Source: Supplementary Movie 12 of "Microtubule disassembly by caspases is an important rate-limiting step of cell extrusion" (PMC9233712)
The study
The authors film the notum, a single-layer epithelium on the back of the thorax, in living Drosophila pupae. They study how dying cells are expelled from the tissue (extrusion) and how cell shape relates to the cytoskeleton, including microtubules.

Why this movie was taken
It tests the link between a cell's apical area and its microtubules when the mechanical state of the tissue is changed from outside. A pulsed UV laser (355 nm) cuts around a large square of tissue to release its prestress; by the methods, cutting starts after one time point. The listed genotype is E-cad-GFP knock-in with UAS-alpha-tubulin-mCherry driven by pnr-Gal4, about 30 h after pupal formation. Left panel: merge (E-cad appears magenta and tubulin green, judged by comparing panels). Middle: E-cad-GFP, marking cell-cell junctions. Right: alpha-tubulin-mCherry, labelling tubulin/microtubules. Movies in the paper are generally local projections near the apical surface. One frame per min; printed clock 0 to 122 min. Scale bar 25 µm.

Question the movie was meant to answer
After the square is cut, what happens over time to the apical area and the tubulin signal of the cells inside it?

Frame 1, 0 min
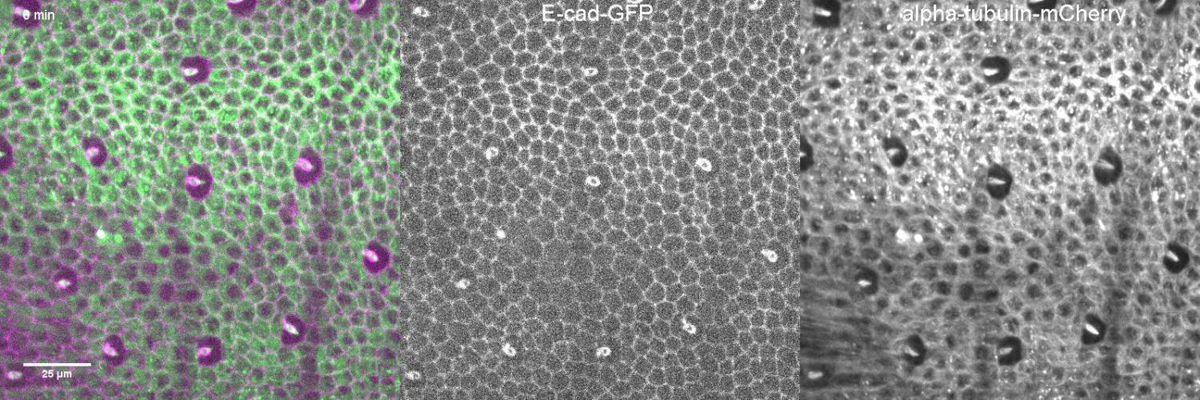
The notum is a single sheet of epithelial cells joined near their apical surface by E-cadherin junctions. Junctions couple each cell's actomyosin to its neighbours', so the sheet holds itself under prestress and a cell's apical area reflects both its own contractility and the pull around it. Microtubules in epithelial cells can form an apical and cortical mesh that may help hold that area open. The laser will isolate a square of tissue from its surroundings, testing whether tubulin follows when apical area is changed from outside rather than by a death programme.

At 0 min the sheet is intact and uncut: E-cad-GFP outlines a continuous network of closely packed polygons, with no gap or recoil. Tubulin fills the cell peripheries as a mesh around darker centres, probably where nuclei exclude it. The bright E-cad rings mark sensory bristle organs; their large surrounding cells carry little tubulin signal, apart from a bright wedge that is probably the nascent shaft or sensory process.

Tubulin is already uneven, stronger in one half of the field. This could reflect pnr-Gal4 expression or the depth sampled on a curved tissue, so each cell is best compared with its own starting level.

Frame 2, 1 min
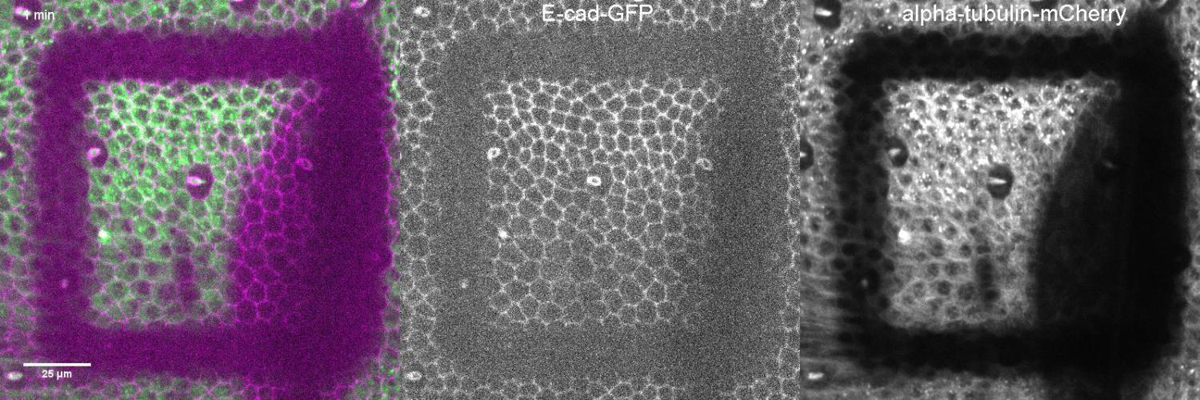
The laser has now struck a square frame of epithelium around an island of living cells, but the island has barely had time to respond. In the frame, E-cad and tubulin signals are almost abolished, although faint ghosts of cells and of one bristle organ remain in place. The dark band is therefore irradiated, bleached and probably damaged tissue, not yet an open gap.

Inside, junctions still form a continuous polygonal network, and the sensory organs keep almost the same spacing as before the cut. The island has not visibly contracted, so any release of prestress is small or incomplete at this point.

Along one side of the island, cells lose most tubulin signal while keeping clear E-cad outlines. The smooth, curved limit of this zone does not follow cell borders, which favours bleaching or a shift in the sampled depth over regulated microtubule loss; leakage from injured cells is also possible. Elsewhere the tubulin mesh persists, making those cells the better baseline.

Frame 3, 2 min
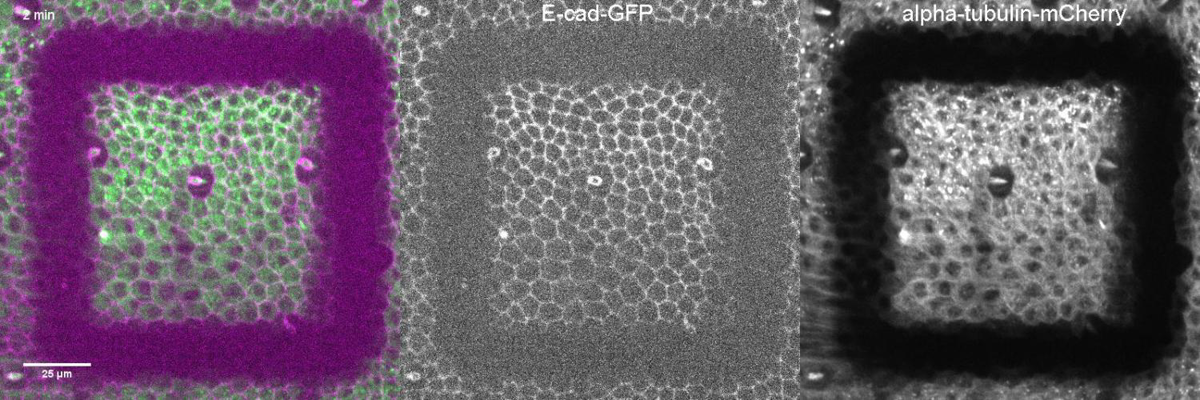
The cells along the formerly dark side of the island still have their microtubules. The tubulin mesh there is back at a level close to that of neighbouring cells, with fine strands around dark centres, and the sensory organ at that edge again shows its bright wedge. Such complete recovery across many cells within a minute, with a curved limit that ignored cell borders, argues against bleaching, leakage or regulated disassembly. The earlier loss was most likely a shift in sampled depth, so it should not be counted as a response to the cut.

The tissue outside is already recoiling: intact cells beyond the frame have moved outward by about 0.5 to 1.5 µm since before the cut, as expected when a sheet under tension is severed. The island itself has barely moved: E-cad junctions remain continuous and apical area inside is within about 1% of its uncut value. The frame is not equally damaged all round. Along one flank, dim cells with tubulin outlines and dark, probably nuclear, centres persist, so that strip may be bleached rather than destroyed and could still hold the island to its surroundings.

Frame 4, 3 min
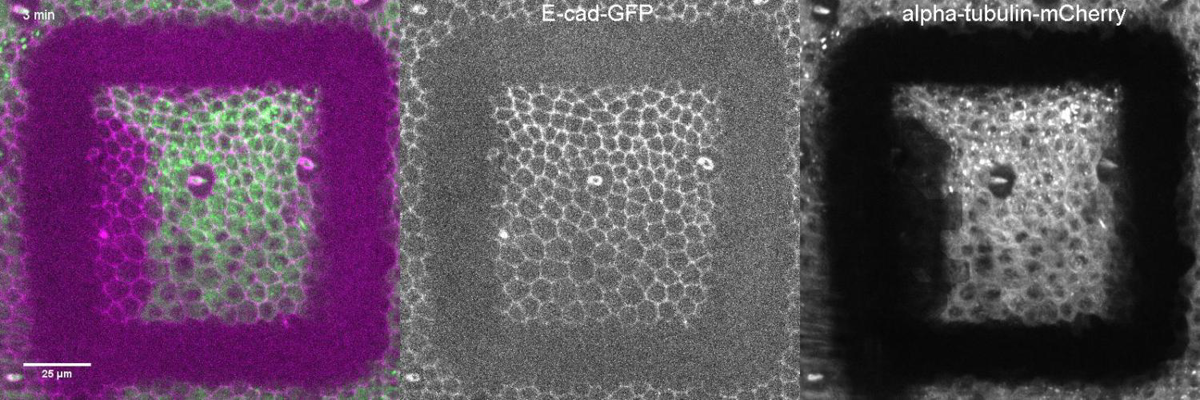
The island is still holding its shape, and the renewed tubulin "loss" along one flank is almost certainly not microtubule disassembly. These cells had a full mesh a minute ago and now look nearly empty, yet their E-cad polygons remain continuous and about the same size. The dark zone ends in straight, stepped edges that cut across cells, which suggests the local projection picked the wrong depth there. The flank sensory organ fits this: its E-cad ring has dimmed too, while a faint trace of its tubulin wedge remains in place. Tubulin along this flank should be left out at this time point.

Elsewhere the island's mesh persists without a clear gain or loss. The sensory organs have kept their spacing, so there is no measurable apical contraction yet. The surrounding epithelium, in contrast, retracts by roughly another micrometre on most sides: intact outer cells shift outward, so the widening of the frame is not only signal loss from damaged border cells. Prestress is therefore being released outside the cut while the island has yet to respond.

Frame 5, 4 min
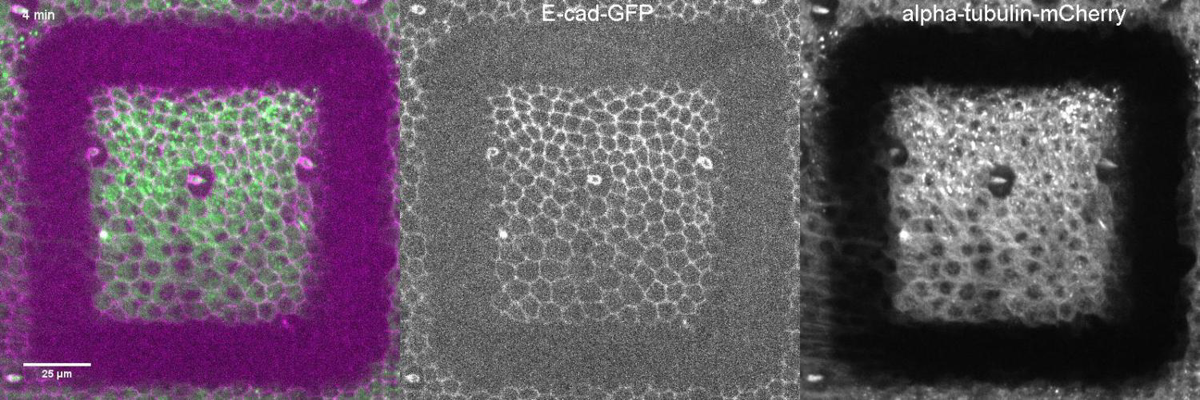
The flank cells kept their microtubules all along: within this minute the tubulin mesh is back across the whole strip that looked empty at 3 min, at a level close to its neighbours and with strands around dark, probably nuclear, centres. The flank sensory organ again shows its E-cad ring and tubulin wedge. A second disappearance and full return confirms a depth-selection error; rebuilding the network cell by cell would be expected to leave a graded, uneven recovery.

With the whole island readable again, its cells show no clear response to isolation. E-cad junctions remain continuous, apical area inside is still within about 1 to 2% of its uncut value, and tubulin shows no consistent rise or fall beyond frame-to-frame flicker. The tissue was nevertheless under tension: since the cut, the surrounding cells have moved outward by about 2 to 2.5 µm on all four sides, and this recoil is now slowing. The island's failure to shrink with it probably means that damaged cells in the frame or overlying matrix still restrain it.

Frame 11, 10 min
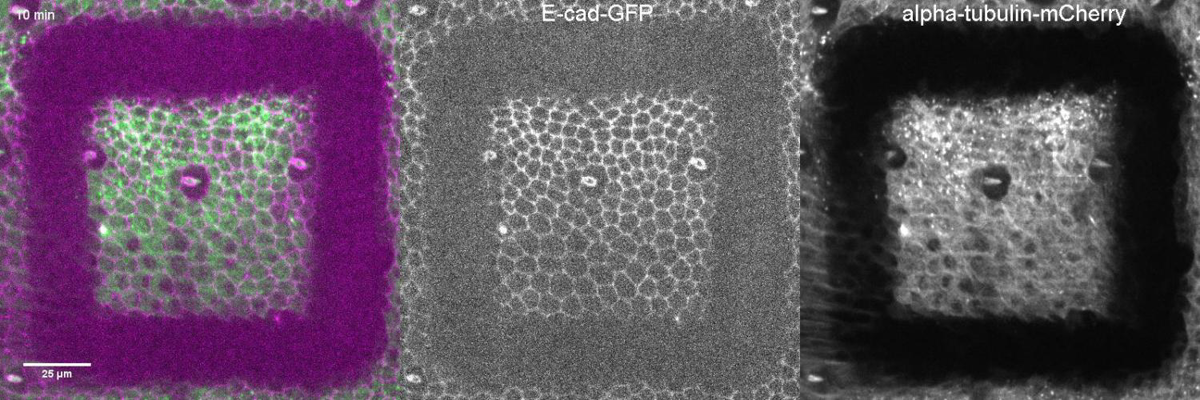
The island has now contracted as a whole. Between about 5 and 8 min nearly all its cells shrank together, and by 10 min apical area inside is about 11% below its value at 4 min, to a similar extent among the small and the large cells. The edge nearest the most tubulin-rich cells has drawn inward by about 3 µm and bows in at its middle. Landmarks inside agree: the central sensory organ and the bright spot on the lower flank are about 7% closer, whereas the two flanking organs approach by only about 2 to 3%, so shortening is stronger across the island toward the tubulin-rich edge than between its flanks. E-cad junctions stay continuous, so the sheet shrinks as a coupled unit. The delay of several minutes after the cut argues against instant elastic recoil; actomyosin shortening, perhaps triggered by the wound, or late release of a restraint would both fit.

Mean tubulin falls by only about 3%, no more than the signal does in tissue outside the frame, so a clear loss of apical area is not accompanied by microtubule depletion. In the larger cells the mesh looks more even, which could mean network rearrangement but also a more apical sampled plane, above the nuclei; abrupt-edged patches still reveal depth errors.

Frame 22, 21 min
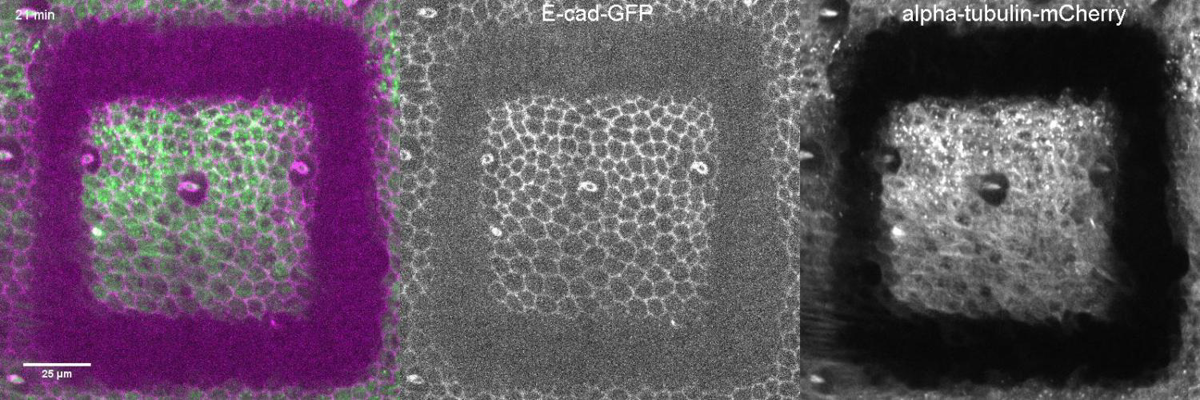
Over these eleven minutes the island reaches its smallest size so far and then starts to re-expand. Apical area inside bottoms out at about 12% below its pre-contraction value between 12 and 14 min, then the small, tubulin-rich cells recover almost fully, to about 96%, while the larger cells stay near 88%. The recovery is mainly along the line between the flanking sensory organs, which move apart by about 2 µm, and the inward-bowed edge has nearly straightened. The contraction was therefore transient in part of the sheet. Cells may be relaxing after a pulse of contraction, or being pulled outward by spreading border cells.

Meanwhile the surrounding epithelium begins to close in on the damaged frame. On both flanks the outer margin and the intact cells behind it advance by about 3 to 5 µm, carrying E-cad polygons and a sensory organ. This looks like early wound closure, probably driven by crawling or actomyosin contraction at the margin, neither of which is labelled here.

Tubulin shows no lasting island-wide gain or loss, either at the minimum of area or during the partial recovery. The finer, more even mesh in the larger cells could still come from a more apical sampled plane.

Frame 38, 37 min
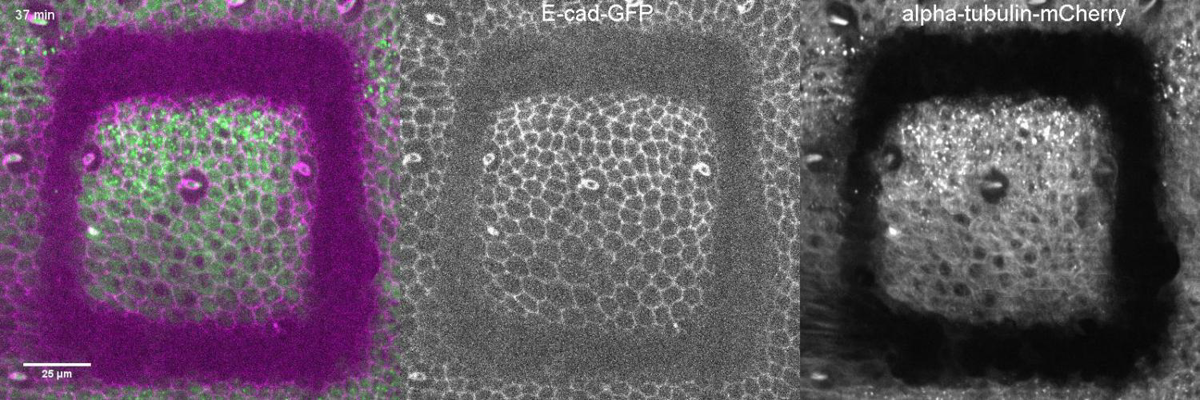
The wound narrows along its flanks while the island's cells reopen. Apical area inside climbs from about 92% back to its pre-contraction value by 30 to 37 min, with the larger cells, which had lagged, regaining about 12%. Interior cells expand with the border cells, so the early contraction is fully reversed rather than masked by spreading at the rim. The edge with the larger cells has moved outward by about 2 µm and its corners are rounding. Relaxation after a contraction pulse, or outward pull from border cells spreading into the frame, could explain this.

The surrounding epithelium advances by roughly another 3 to 6 µm on the flanks. Outer E-cad polygons and sensory organs are carried inward as a connected sheet, gradually and without a jump, as expected for crawling or margin contraction rather than recoil.

Mean tubulin in the island dips by about 7% as the cells widen, within the roughly 3 to 12% decline in tissue outside the frame, so bleaching or dilution over a larger apical area could account for it. Dark, probably nuclear, centres sharpen in the larger cells, which may reflect sampled depth or flattening that brings nuclei nearer the surface. In the smaller, tubulin-rich cells bright puncta persist; whether they are microtubule foci or tubulin clusters is unclear.

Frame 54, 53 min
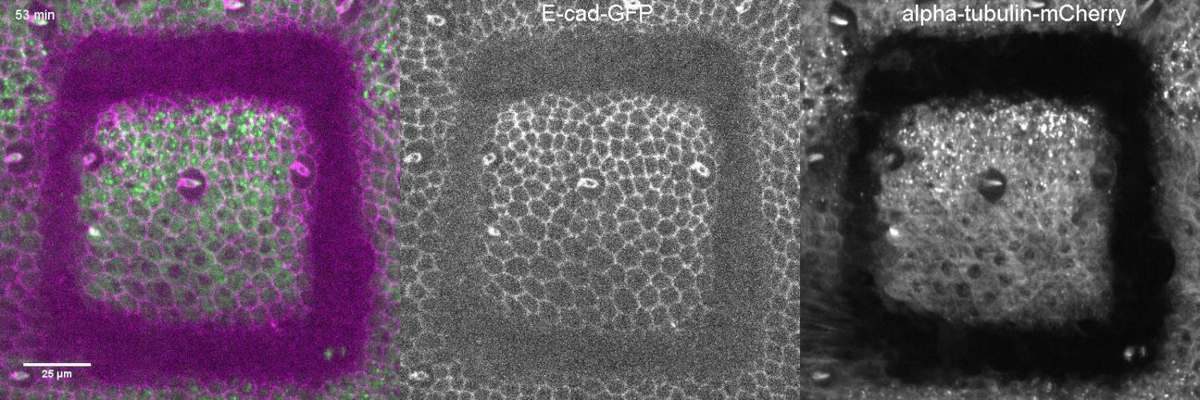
The island has settled into a near-steady shape, and closure has slowed almost to a halt. Apical area inside stays within about 1% of its value at 37 min, the central, flanking and lower-flank landmarks keep their spacing to within about a micrometre, the E-cad network stays continuous, and the outer margin advances by only about 1 µm. Border spreading and any inward contraction are probably close to balanced, or damaged tissue and matrix still restrain both margins. With apical area constant, mean tubulin drifts down by about 6%, as it does in tissue outside the frame, which fits bleaching.

The wound also gains new occupants. A pair of compact, tubulin-bright, E-cad-negative bodies, each a few micrometres wide, appears in the damaged frame near one outer corner by about 40 min and remains, varying in brightness. Near the diagonally opposite corner, by about 45 min, a much fainter body about 10 µm across enters the frame and changes shape. It has no E-cad outline, so it looks like a wandering cell rather than part of the sheet. In wounds of the pupal wing, hemocytes gather and engulf debris (PMC6101747); both objects could be debris and phagocytes, but no hemocyte marker is present to tell.

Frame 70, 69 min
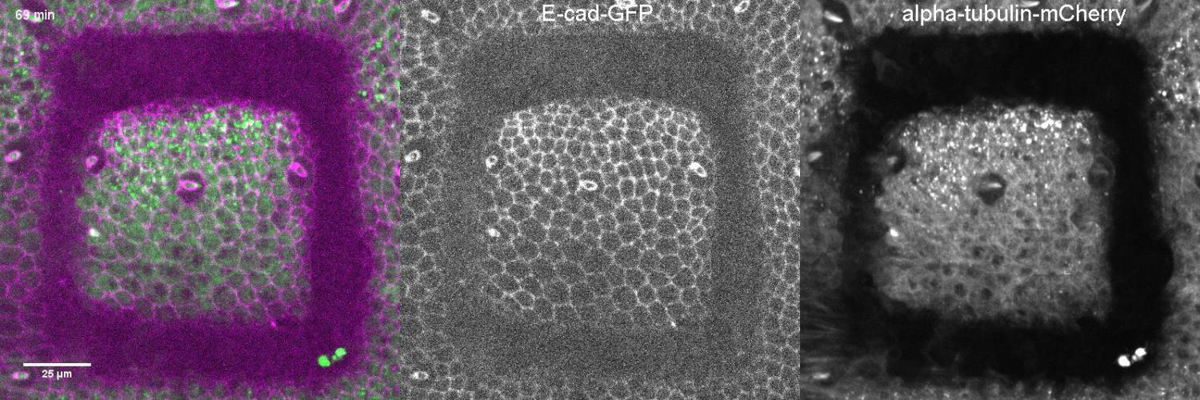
The island begins to contract again, slowly and as a whole. Apical area inside falls by about 5% in these sixteen minutes, in the small and the large cells alike and in the centre as much as at the rim, while the E-cad network stays continuous. Most of the shortening is again across the island toward the tubulin-rich edge, which retreats by about 1.5 µm; the two flanking sensory organs come only about 2 µm closer. This uniform, gradual shrinkage fits actomyosin shortening across the sheet after its outside pull was released, though no myosin is labelled. The outer margin scarcely advances, so the gap at the tubulin-rich edge stops narrowing.

Mean tubulin does not fall with the area: it stays level or rises by a few percent, and the mesh and punctate zone persist.

In the damaged frame, the faint E-cad-negative cell crawls about 10 µm between roughly 49 and 63 min and shows a dark, probably nuclear, centre while its outline keeps changing, as expected of a motile cell such as a hemocyte. In the opposite corner the paired tubulin-bright bodies become much brighter by 58 min and turn around each other; a phagocyte moving debris, passive drift or changing depth could explain that.

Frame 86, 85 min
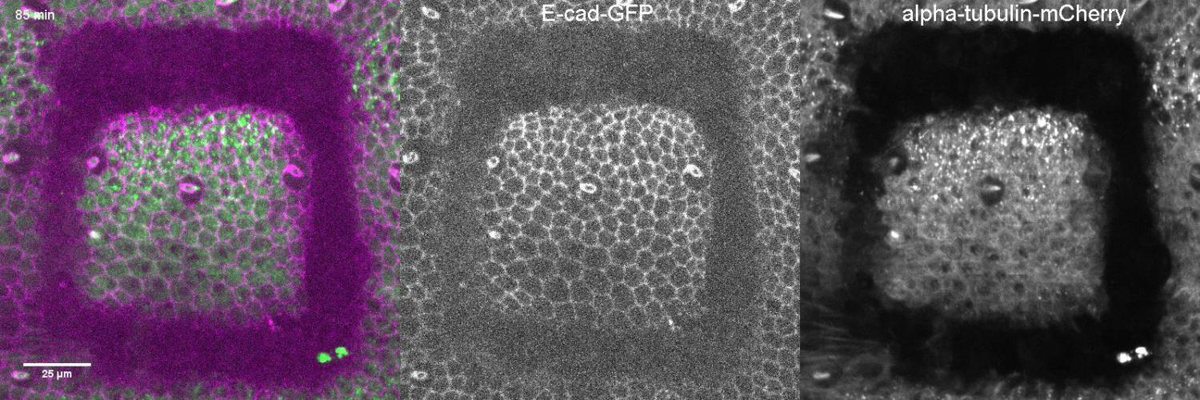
The island keeps contracting at the same slow pace. Apical area inside falls by a further 6%, about 11% since 53 min, and the cells in the centre shrink at least as much as those at the rim. The two flanking sensory organs draw about another 2 µm closer, mostly because one flank moves toward the central organ, and the tubulin-rich edge retreats by about 1 to 2 µm. The gradual pace and continuous E-cad network fit weak actomyosin shortening throughout the sheet rather than at its edge alone.

Tubulin does not follow the area down. Mean tubulin in the same cells is nearly unchanged, while signal outside the frame is level or drifts slightly lower; the fine mesh in the larger cells and the puncta in the smaller ones persist. Any microtubule loss that scaled with the area loss should have lowered this mean, so none is seen.

The wound is no longer closing on the tubulin-rich side: the island's edge withdraws and the outer margin backs away by about 2 µm, so the gap there widens by about 3 µm. The faint motile cell narrows from about 75 min and is gone by 84 min, probably leaving the sampled plane. The tubulin-bright bodies shift around each other but stay in their corner.

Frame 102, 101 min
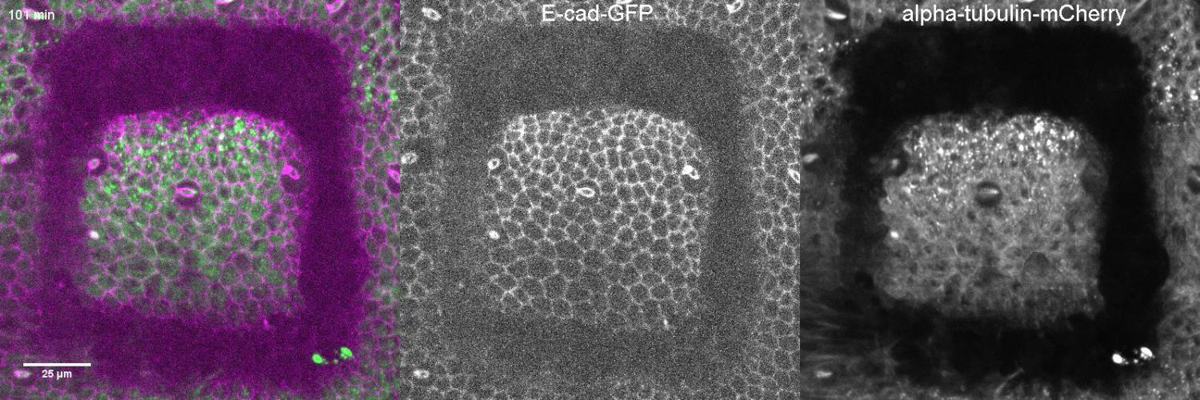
The island keeps contracting, now slightly more slowly. Apical area inside falls by another 4 to 5%, so interior cells are about 15% smaller than at 53 min. The two flanking sensory organs approach by only about 1 µm, and the tubulin-rich edge draws inward by a further 2 µm. The central organ shifts in the same direction as that edge by about 1.5 µm, so part of the edge's retreat is the sheet sliding as a unit. E-cad junctions remain continuous and cell number inside shows no clear fall, so shrinkage of individual cells, not their loss, accounts for the smaller area.

Mean tubulin drops by only about 2%, within the slow fading seen outside the frame, so the mesh is not depleted as the cells narrow. The puncta stay concentrated in the smaller cells near the retreating edge. From about 93 min, the larger cells show irregular brighter strands between darker areas. These may be bundled or cortical microtubules, but the pattern changes every few minutes and a shift in sampled depth could expose it.

The gap at the tubulin-rich edge widens again, while the flanks advance little. The tubulin-bright bodies repeatedly split into smaller pieces and regroup in the same corner, consistent with debris being moved by a phagocyte or simply drifting.

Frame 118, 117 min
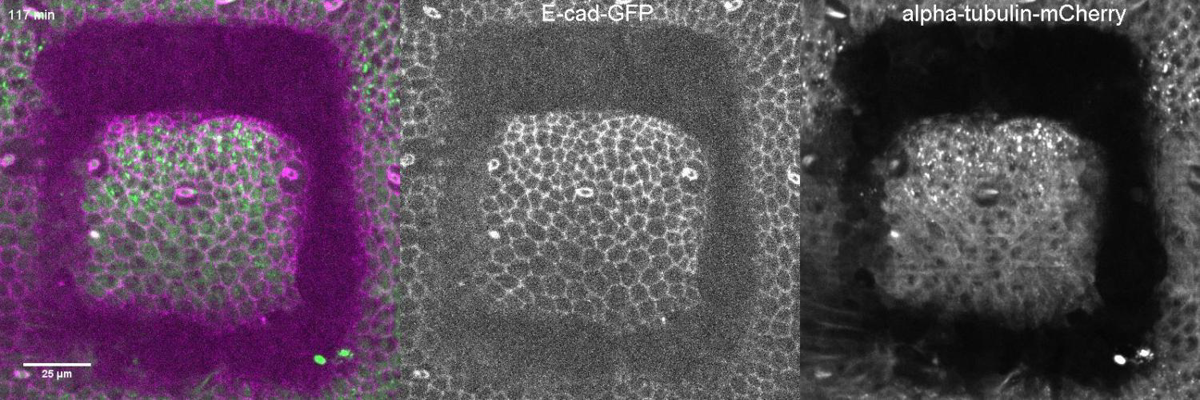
The island's contraction slows but does not stop. Apical area inside falls by another 3%, although the sensory organs and the lower-flank bright spot change their spacing by only about 1 µm: the loss is spread thinly through many cells, so single landmarks barely register it. Actomyosin shortening and the resistance of the sheet or its attachments may be approaching balance. The tubulin-rich edge retreats by about another 1 µm and looks irregular, with a shallow step of 2 µm or less beside a rounded lobe. Border cells at the step may be contracting while their neighbours spread, although a few rim cells could instead be dropping out of the sampled plane. The E-cad network inside stays continuous.

Mean tubulin falls by about 4%, close to the fading outside the frame. Puncta spread toward the central organ and withdraw again within minutes, so I read no directed remodelling from them. Since 53 min interior cells have lost about 17 to 18% of their apical area with no matching microtubule depletion.

The flanking margins advance by less than about 1 µm, and the gap on the tubulin-rich side stays wide; the tubulin-bright debris, one piece now dimmer, stays in its corner.

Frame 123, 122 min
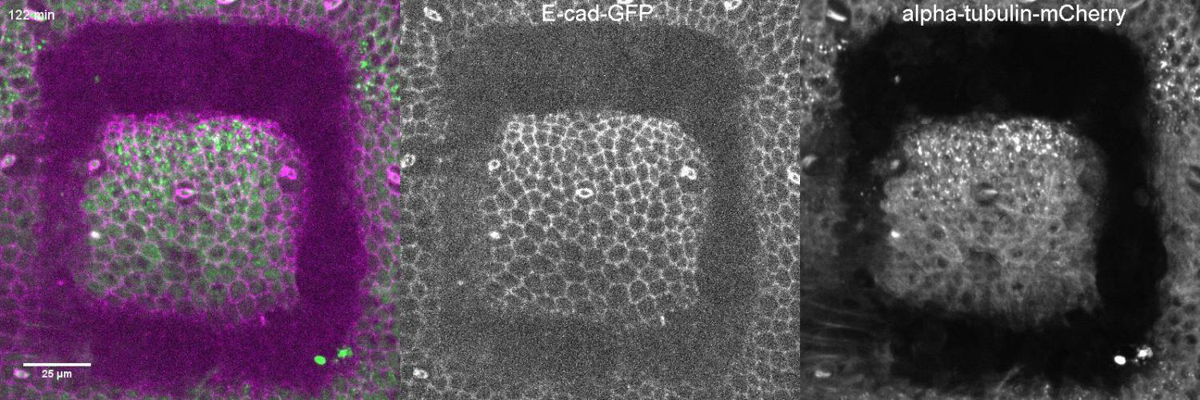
The island ends the movie near balance: over these last minutes its sensory organs and the lower-flank bright spot keep their spacing to within about 1 µm, its E-cad polygons remain continuous, and apical area falls by less than 1%. The irregular outline of the tubulin-rich edge persists, so any visible remaining activity is at the border.

Tubulin puncta again thin out beside the central organ while staying dense toward that edge. They have spread and withdrawn this way before, and abrupt-edged patches still cross the mesh, so sampled depth is a likely cause and microtubule remodelling is not shown.

Over the whole movie apical area inside went down by about 12% by 14 min, back to its starting value by 37 min, and down again by about 18% from 53 min to now. Between the flanking organs this last phase appears as about 6 µm, or 8%, of shortening, because more of the shrinkage ran across the island. Mean tubulin fell by only about 4% during it, less than the roughly 9 to 12% lost by tissue outside the frame. The isolation therefore did reduce apical area, and microtubules were not depleted with it.

The gap at the tubulin-rich edge remains wide. A small tubulin-bright speck, probably debris, appears in the damaged frame at 121 min.

